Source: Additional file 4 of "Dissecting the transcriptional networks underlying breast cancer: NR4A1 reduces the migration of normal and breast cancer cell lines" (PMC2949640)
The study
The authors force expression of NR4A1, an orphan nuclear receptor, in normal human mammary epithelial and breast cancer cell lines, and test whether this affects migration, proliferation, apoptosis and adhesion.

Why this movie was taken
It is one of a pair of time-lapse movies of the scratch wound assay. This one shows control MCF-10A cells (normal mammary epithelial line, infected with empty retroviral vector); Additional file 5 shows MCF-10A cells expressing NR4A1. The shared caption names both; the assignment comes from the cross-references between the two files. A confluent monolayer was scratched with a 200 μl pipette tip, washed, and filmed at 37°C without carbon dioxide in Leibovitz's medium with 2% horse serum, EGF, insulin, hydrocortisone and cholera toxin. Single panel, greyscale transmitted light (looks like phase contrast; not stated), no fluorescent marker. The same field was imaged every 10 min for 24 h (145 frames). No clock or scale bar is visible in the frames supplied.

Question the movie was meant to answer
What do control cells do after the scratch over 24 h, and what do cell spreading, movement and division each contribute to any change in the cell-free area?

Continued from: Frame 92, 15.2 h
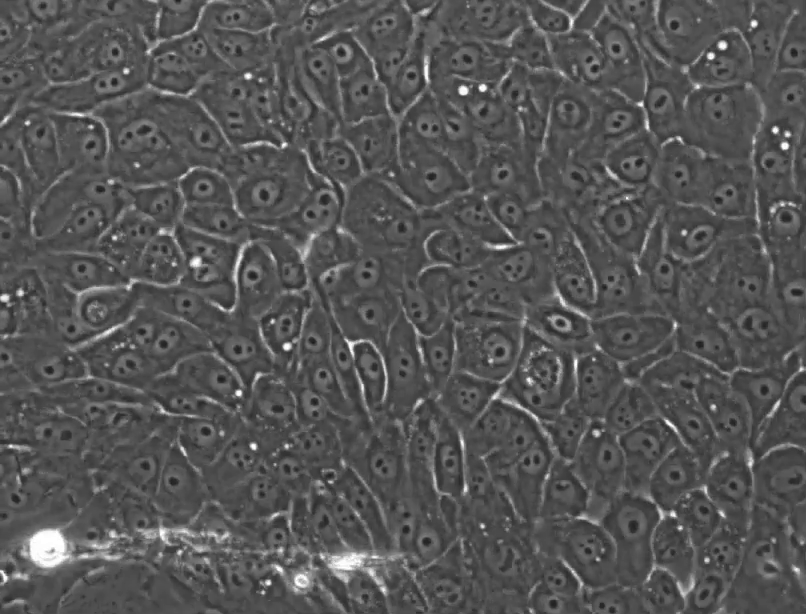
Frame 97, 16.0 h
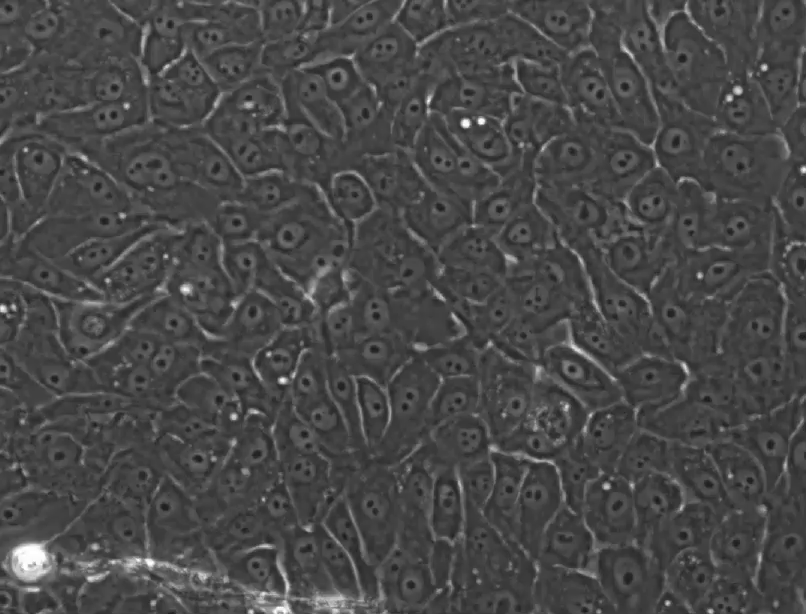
The sheet keeps shearing as it advances: cells on the far side of the fold and many rows back travel two to three times as far woundward as those beside the persistent sphere. The fold, already straightened, now tilts as its sphere end lags. The compact bright bundle at its other end is drawn out and dims, fitting retracted material being pulled thinner by the moving sheet. A thin, straight strand becomes clearer between the sphere and the cells behind it, probably a retraction fibre or stretched border, so the sphere stays tethered while shifting sideways.

The lens-shaped cell deep in the sheet widens again and keeps a nucleus with a nucleolus, so its contraction was not the mitotic entry I considered. In mid-sheet, hooked borders give way to a broad, flat cell with one curved edge, probably a lamella sliding over or under its neighbours. No new division is evident.

The ring ahead of the fold and most of the gap are leaving view, so the continuing travel no longer measures closure directly.

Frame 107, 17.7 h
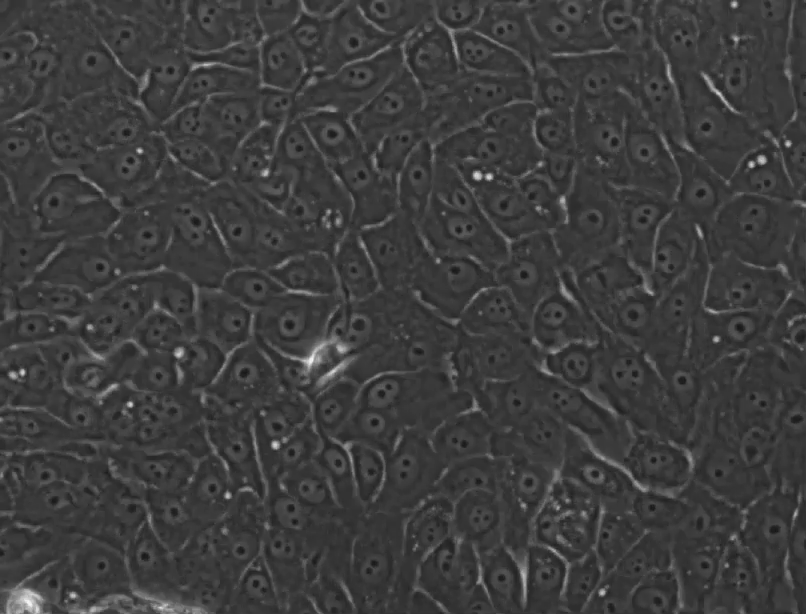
The sheet keeps travelling toward the wound, but its speed varies across its width and with depth. Nuclei near the front and away from the persistent sphere move about twice as far as the sphere, and somewhat farther than nuclei many rows back, so stretching now adds to travel. Cells in the column behind the sphere lag too, which suggests that its drag is passed back through cell junctions. Some nuclei in this slow zone bunch together, probably through local compression or overlap.

A small, bright-rimmed focus sharpens between mid-sheet cells by 16.3 h and persists as they flow. It yields no daughters, so a contracted or extruding cell, or bunched borders, seems likelier than mitosis. Farther along the sheet, a cell's long curved edge sharpens beside a smooth zone, probably stretched lamella.

No division is evident, so movement and reshaping dominate here. With the fold mostly out of view and no gap visible, neither closure nor absolute speed can be measured.

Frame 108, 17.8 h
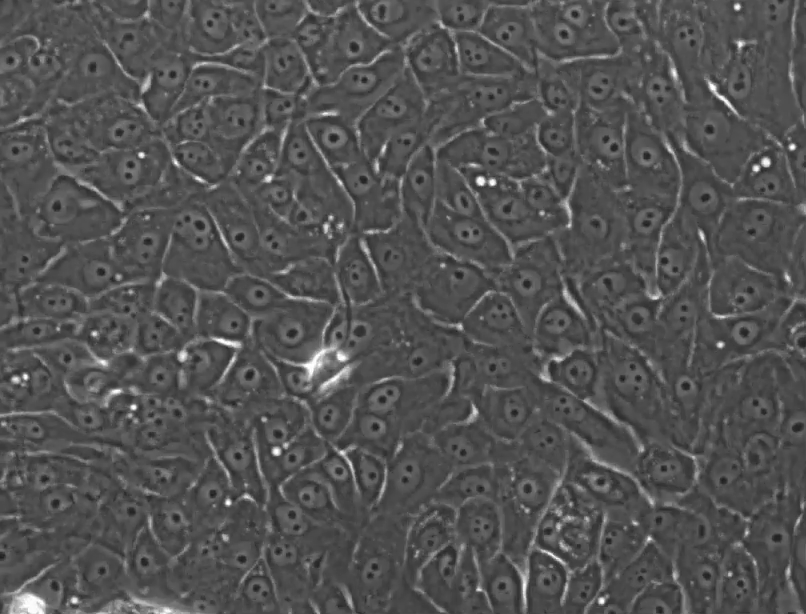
The sheet keeps flowing woundward with the same shear. In this ten-minute step, nuclei beside the bright mid-sheet focus and ahead of it move several times farther woundward than some in the column behind the persistent sphere. A few slow-zone nuclei slip sideways toward the faster cells instead, probably because junctions transmit the unequal pull and neighbours must rearrange to accommodate it.

Cell borders shift here too. A cell beside a bright granule gains a sharp rear edge, and its corner becomes more angular. It keeps its nucleus and does not round up, so rear actomyosin contraction or overlap with its neighbour is likelier than mitosis. Just behind it, a smooth arched border becomes kinked where another border meets it, fitting local junction tension. Many borders also look crisper across the field, so focus may contribute.

The mid-sheet focus travels with its neighbours and shows a clearer round knob, possibly an extruding cell or bleb. No new division is evident.

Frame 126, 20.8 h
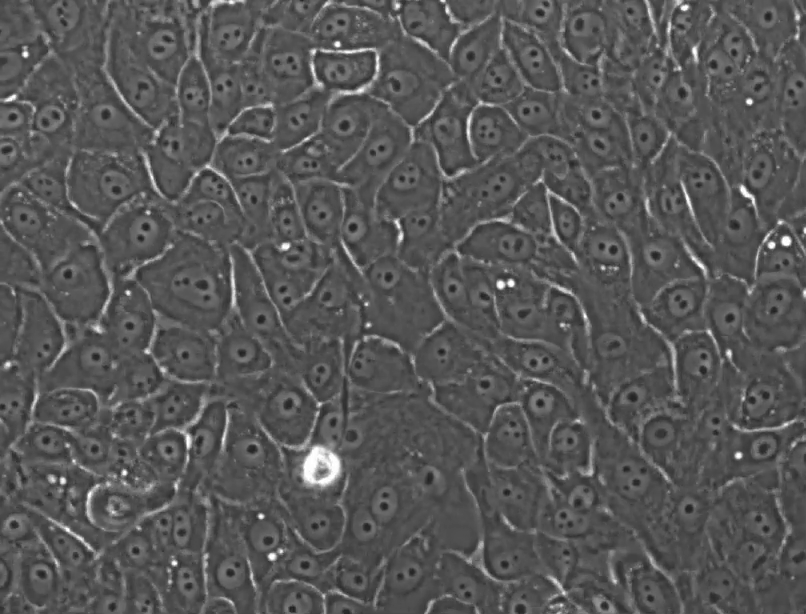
The sheet keeps flowing woundward but more slowly: its apparent speed is now about two thirds of that at 13–15 h. No fixed landmark is in view, but the stage drifted far too little while debris was visible to explain this. The gap has probably closed or the cells are crowding ahead.

The shear partly reverses. After the sphere and the last of the fold leave view, the front rows of the column that lagged behind the sphere speed up while mid-sheet slows, and they end slightly faster than it. Bunched, elongated cells there regain spacing, probably as local drag and stored compression fell. Rows farther back in the same column still move only about half as fast as the far side.

The mid-sheet focus condenses from an angular, tethered bundle into a compact bright sphere, with a thin dark strand trailing behind it. Over three hours it gives no daughters, so extrusion or death now fits better than bunched borders. In the slow column, a ringed body stays nested in a crescent-shaped cell. It can be followed back to about 10 h, so chance overlap is less likely; it may be engulfment by entosis, which loss of matrix adhesion typically triggers (PMC5505699).

Deeper in the sheet, one cell's outline sharpens from about 19.3 h, probably through contraction; it never rounds. No division is certain.

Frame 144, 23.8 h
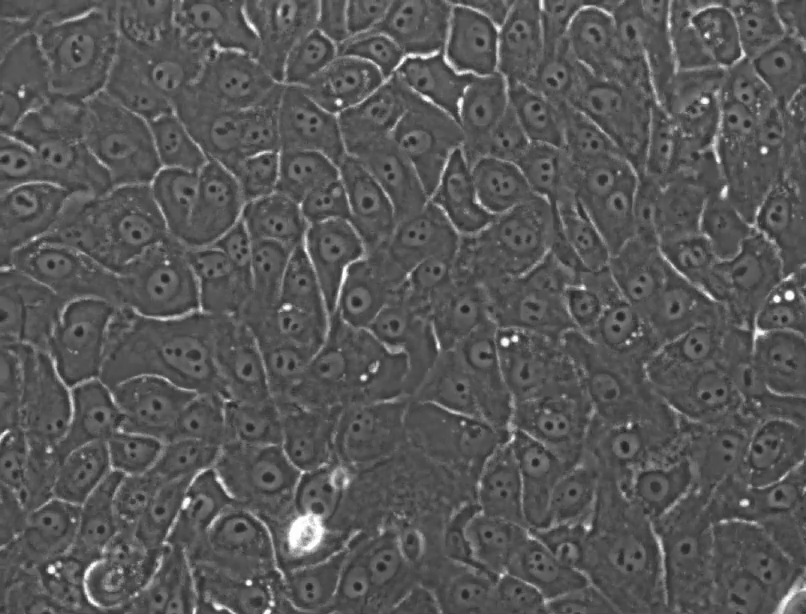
The sheet remains a connected monolayer 23.8 h after wounding, and its flow is dying down while division resumes. Apparent speed falls over these three hours from about two thirds to under one third of its 13–15 h value, in every region, and speeds become more even, with the front rows of the formerly lagging column slightly ahead. This probably reflects closure or crowding beyond the field, but neither is visible.

Two cells divide. Deep in the sheet a cell contracts into a lens at 22.2–22.3 h with a central chromatin plate, shows two separated plates at 22.5 h and a new border between two cells at 22.7 h; both daughters then rebuild nuclei. At the far side a cell rounds up by 22.8 h, separates its chromatin at 23.0 h and is two flattening cells by 23.2 h. Both occur far from any free edge, so they raise cell number in an already covered sheet rather than covering substrate.

The sharply outlined deep cell loses most of its bright border by 22.8 h, so its contraction was temporary. The compact sphere still does not divide; by 23.3 h a small ringed body appears near its trailing strand, perhaps a bleb or shed fragment, strengthening extrusion or death. The crescent-wrapped ringed body persists, fitting engulfment without proving it.

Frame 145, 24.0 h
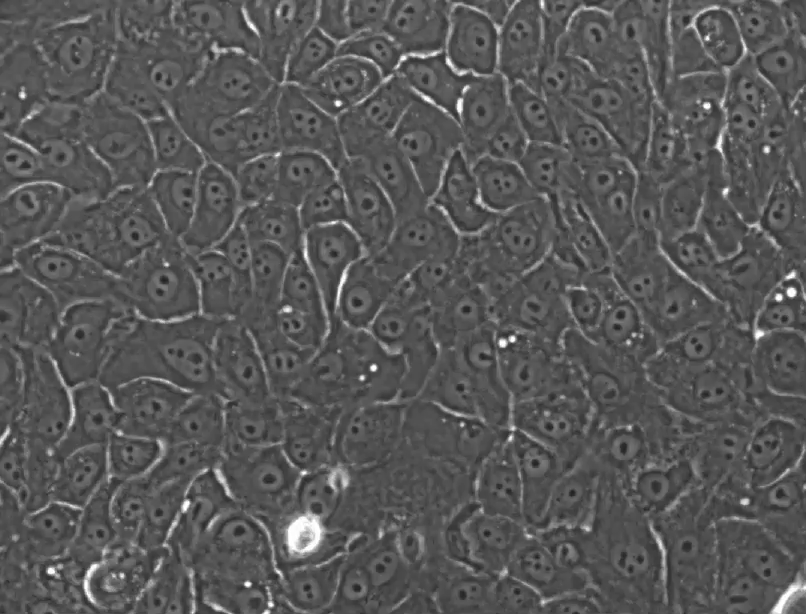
The sheet ends the 24 h as an intact monolayer whose borders remodel faster than its cells travel. Over this last ten minutes most nuclei barely move, while several junctions change: a curved border sharpens into an angular hook as the nucleus beside it slips sideways, and two adjacent cells that shared a rounded outline become more clearly separated. Small shifts in actomyosin tension or overlap probably explain this. The small step extends a slowdown that has lasted several hours, but one step cannot show that migration has stopped.

The compact sphere stays undivided and the crescent-wrapped body persists, so neither interpretation changes. Another bright-rimmed body lies at the field edge, its nature unclear.

Across the movie, collective travel drove most of the visible advance. Spreading gave fast but reversible gains. At least fifteen divisions were visible, ten of them between 3.3 and 8.7 h; nearly all lay behind the front, and the last two came after this field was covered. Final closure was not observed.

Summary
MCF-10A cells behave as a junction-coupled epithelial sheet that moves into space once a free edge appears. At 0 h the border is torn and granular. By 1.2–4.2 h border cells extend ruffled lamellae, probably through Rac/Arp2/3-driven actin, and their bodies follow. From about 6.5 h many rows travel together. The fold and the large leading nucleus advance against stationary gap debris, and new cells enter from behind. Leaders stay unstable: between 10.8 and 11.5 h one pulls away and its trailing margin recoils, and at 14.0–14.3 h a thin bridge fails, reopening space. At least fifteen cells divide: ten between 3.3 and 8.7 h, three between 10.7 and 13.2 h and two between 22.5 and 23.2 h, nearly all behind the front. From 15 h the sheet shears as cells near a persistent bright sphere lag; after the sphere leaves view, the front rows of that column catch up by 20.8 h. Cells cover essentially the whole field by 17.7 h. Flow then declines to under a third of its 13–15 h speed, and at 24 h an intact monolayer is still remodelling its borders.

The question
Control cells advance as a cohesive sheet and cover the initially bare part of this field. Movement contributes most: at 9.8 h the front lies about half the field height beyond its 0 h position, and follower rows keep pace through 13.7 h. Spreading starts the advance and fills spaces between leaders, but lamellae retract and gaps reopen (10.8–14.5 h). Divisions (e.g. 3.3, 4.5–5.7, 6.8, 7.8, 8.7, 10.7, 11.8, 13.2 h) add cells mainly behind the edge, many within a few rows of it, and daughters cover more area only after flattening. One border cell divided at 7.2 h, and one of its daughters appeared to round up again. The movie answers partly. Only one margin is visible, the front has left view by about 16–17.7 h, and the shares of the three contributions were not measured. Closure and any NR4A1 effect cannot be judged from this movie alone.

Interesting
1. One leader outran its followers (10.8–12.3 h), and its margin recoiled. Traction may have exceeded junction strength. I am fairly sure of the separation but unsure of the cause. E-cadherin and myosin reporters with traction-force microscopy, or mild ROCK inhibition, could test this.

2. The column behind the persistent sphere lagged (15.2–17.8 h); its front rows then caught up (by 20.8 h) while rows farther back stayed slow. Local drag may pass back through junctions, with stored strain released later. The shear is clear, but the sphere as its source is uncertain. Velocity mapping, laser removal of similar bodies and α-catenin depletion could test it.

3. A ringed body stayed within the same cell from about 10 h to the end, later wrapped by a crescent-shaped outline. It could be engulfment, perhaps entosis, removing a cell without leaving a gap. Its persistence makes chance overlap less likely, but confidence is low because a vacuole or stacked cell could look similar. Two-colour mixed sheets, confocal z-stacks, LAMP1 and caspase reporters, and ROCK inhibition would help distinguish these.

